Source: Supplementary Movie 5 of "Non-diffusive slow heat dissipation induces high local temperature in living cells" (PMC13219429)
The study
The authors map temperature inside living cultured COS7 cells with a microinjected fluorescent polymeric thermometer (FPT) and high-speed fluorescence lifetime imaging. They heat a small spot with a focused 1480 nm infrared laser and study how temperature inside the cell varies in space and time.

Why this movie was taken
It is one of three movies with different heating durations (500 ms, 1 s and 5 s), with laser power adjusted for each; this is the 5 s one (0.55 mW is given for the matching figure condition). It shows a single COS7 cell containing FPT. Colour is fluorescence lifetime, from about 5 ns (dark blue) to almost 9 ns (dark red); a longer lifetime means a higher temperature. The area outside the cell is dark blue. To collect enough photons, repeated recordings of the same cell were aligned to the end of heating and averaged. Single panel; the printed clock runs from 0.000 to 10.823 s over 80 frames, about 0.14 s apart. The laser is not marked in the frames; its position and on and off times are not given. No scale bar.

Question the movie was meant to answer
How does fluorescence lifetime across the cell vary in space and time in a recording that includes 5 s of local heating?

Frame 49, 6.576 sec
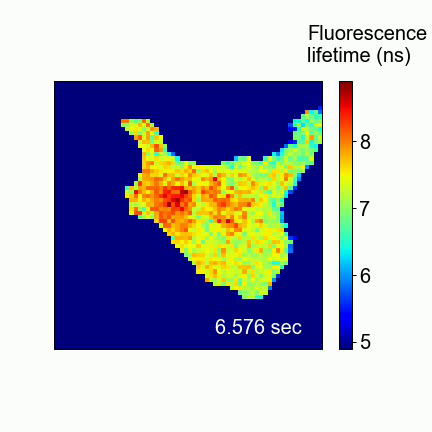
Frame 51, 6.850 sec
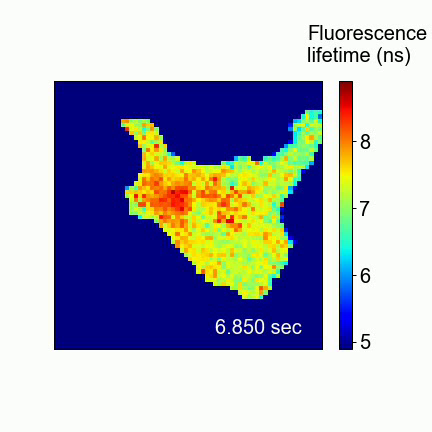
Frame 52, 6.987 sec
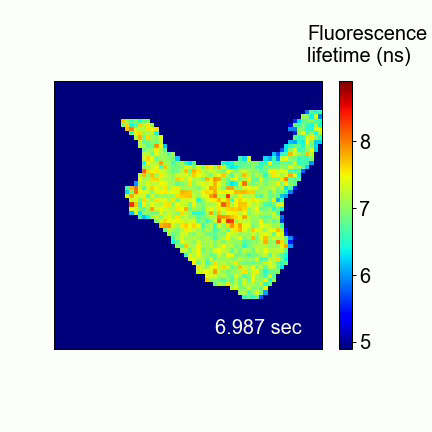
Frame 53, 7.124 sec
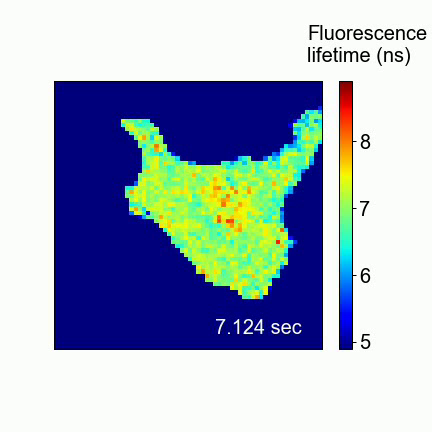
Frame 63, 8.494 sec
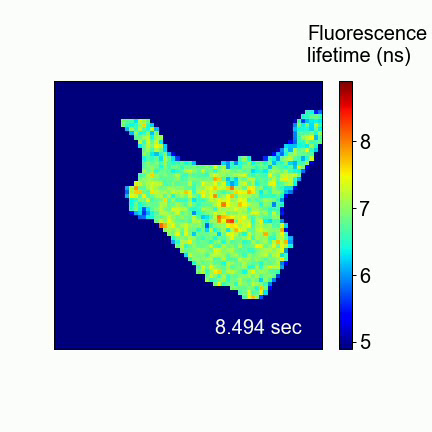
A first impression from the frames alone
After heating ends, a slow cooling tail of nearly equal size remains across the whole cell. Seen: the focus had gained about 1.4 ns and the far arm about 0.4 ns. By 7.124 s both keep about 0.2 ns, which halves in roughly 0.6 s and is gone by about 9 to 9.5 s. The slow part is therefore about one seventh of the response at the focus but about half of it in the far arm. Known: conduction in water over cell-sized distances is a matter of milliseconds. Inference: a shared store (medium, glass, or the whole cell) sets the tail, because heat kept only at the heated spot would not give equal residues. If slow polymer re-expansion scaled with the local gain, it would leave more at the focus. A tail read only at the focus could be mistaken for slow intracellular heat release.

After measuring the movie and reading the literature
Slow cooling tail looks like warmed surroundings
After a laser stops warming one spot in a cell, a small, slowly fading warmth remains at a similar level across the whole cell, and ordinary heat conduction from a long heated column of water predicts a tail of about that size and duration, although the water beside the cell was never measured.

Untested first: nobody in this material measured the water beside the cell. What follows about the cause is inference.

What is seen is firm. When the laser stops, the heated spot has gained 1.18 ns and the far arm 0.41 ns. At 7.124 s they keep 0.22 and 0.24 ns, and the rest of the body about 0.17. Half-times are 0.5 to 0.64 s. In 4 of 4 whole-cell movies a flat tail fits far better than one proportional to local gain. But flat is only approximate: it is formally rejected in 3 of 4, one movie is a weak test, and in two the focus keeps less than elsewhere.

What could hold a shared warmth? The paper argues for slow, non-diffusive release inside cells. Its conduction calculation starts with no warming beyond 0.65 um. Yet the beam is absorbed over roughly half a millimetre of water (established knowledge, value assumed). I calculated conduction from that column. With nothing fitted, relative tail areas for 0.1 to 10 s of heating come out at 0.13, 0.36, 0.53, 1 and 1.19; the paper's figure, from 28 to 30 cells each, reads about 0.05, 0.42, 0.53, 1 and 1.23. Heating only the medium also gives the slow tail, in 30 cells.

Several results go against this reading. The model's tail is too small after 5 s and too large after 0.5 s. Its beam shape ran to the limit of the fit in every movie, and it misses a slow creep at the focus that vanishes at once. It predicts no lingering hot spot, but Fig 5 and Movie 6 show a small one for a few hundred milliseconds, with a slight excess to about 1 s. Liposomes show no slow tail. Their sealed, shallow wells may explain that, but only if the water was about as thin as I assumed. Reported effects of the nucleus, actinomycin D and vesicles are not addressed.

So a mostly bath-set tail, perhaps with a small local part, is the best reading at about 70%; the authors' reading keeps about 15%.

The tail, its dependence on heating time and a centre-periphery comparison over a few micrometres are published (Figs 3-5, Supp Fig 11). Left as new are the whole-cell comparison of tail with gain in four cells, and the point that bath conduction predicts the heating-time trend. The physics is ordinary; the interest is that it bears on the paper's main conclusion. Deciding tests: thermometer in the medium beside the cell, and liposomes under the same depth of water.

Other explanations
(a) Non-diffusive release by biomolecules (the authors), about 15% as main source. For: a gradient outlasts heating by 200-300 ms, centre above periphery in Fig 5 and Movie 6, which simple conduction does not give; liposomes and membrane vesicles cool faster, nucleus slower than cytoplasm, actinomycin D speeds nuclear cooling. Against: a store charged by local temperature should leave most at the focus, which fails in 4 of 4 whole-cell movies. The authors' conduction model starts with no warming beyond 0.65 um, so it cannot contain a bath tail. The liposome control may differ in water depth: 50 um wells sealed under a cover glass against 2 mL of medium. Assuming an 80 um layer the model leaves about 2.5% at 1 s, against about 9% for a deep bath; observed 0.1+-2.2%. That test depends on my assumed depth.
(b) Slow polymer re-expansion, about 5% as main source: should scale with gain; the paper reports the same curve with Rhodamine B (Supp Fig 12) and Cy3. Could still add the small gain-following part.
(c) Glass, oil or objective as separate store, about 7%: not separable from medium here.
(d) Drift, display, cycle averaging, shutter jitter, about 3%: they affect the switch frame or the baseline, not a tail of about 2 s.

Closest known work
PMC13219429 (source; the only paper opened): same tail, heating-time dependence, small size dependence, and centre/periphery curves in Fig 5. What is left: tail against gain across whole cells (4 cells), and the calculation that bath conduction gives the Supp Fig 11c ordering.
Not opened, seen only as search listings: PMC11609584 (heat application in live-cell imaging), PMC10354118 and PMC13647896 (photothermal imaging in water); PMC7242542 (challenge of intracellular temperature). Whether any covers bath heating was not checked, so novelty beyond the source is weakly tested. Heat build-up around an absorbed beam is standard physics (established knowledge).

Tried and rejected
Drift or bleaching as the source: rejected (0.012 ns or less in all four movies, a check, 0.013). First regressions shared a noisy baseline and gave positive slopes (0.040, 0.056, 0.056, and 0.178 in the main movie); repeated with separate baselines and distance bins, slopes are 0.070 (main), -0.006, -0.027, -0.036. The frame in which heating stops was dropped for row-scan timing. Adding the 4 s heating cycles did not remove the model's misfit in size. A strictly flat tail is rejected in 3 of 4 movies. Decoding of Movie 6 is approximate: the centre saturates while heated, negative values are clipped and the lower end of the colour bar was slightly misplaced. Across the four movies heating time, power and cell change together (one cell for 5 s, two for 1 s, one for 0.5 s), so heating-time dependence rests on Supp Fig 11, read by eye.

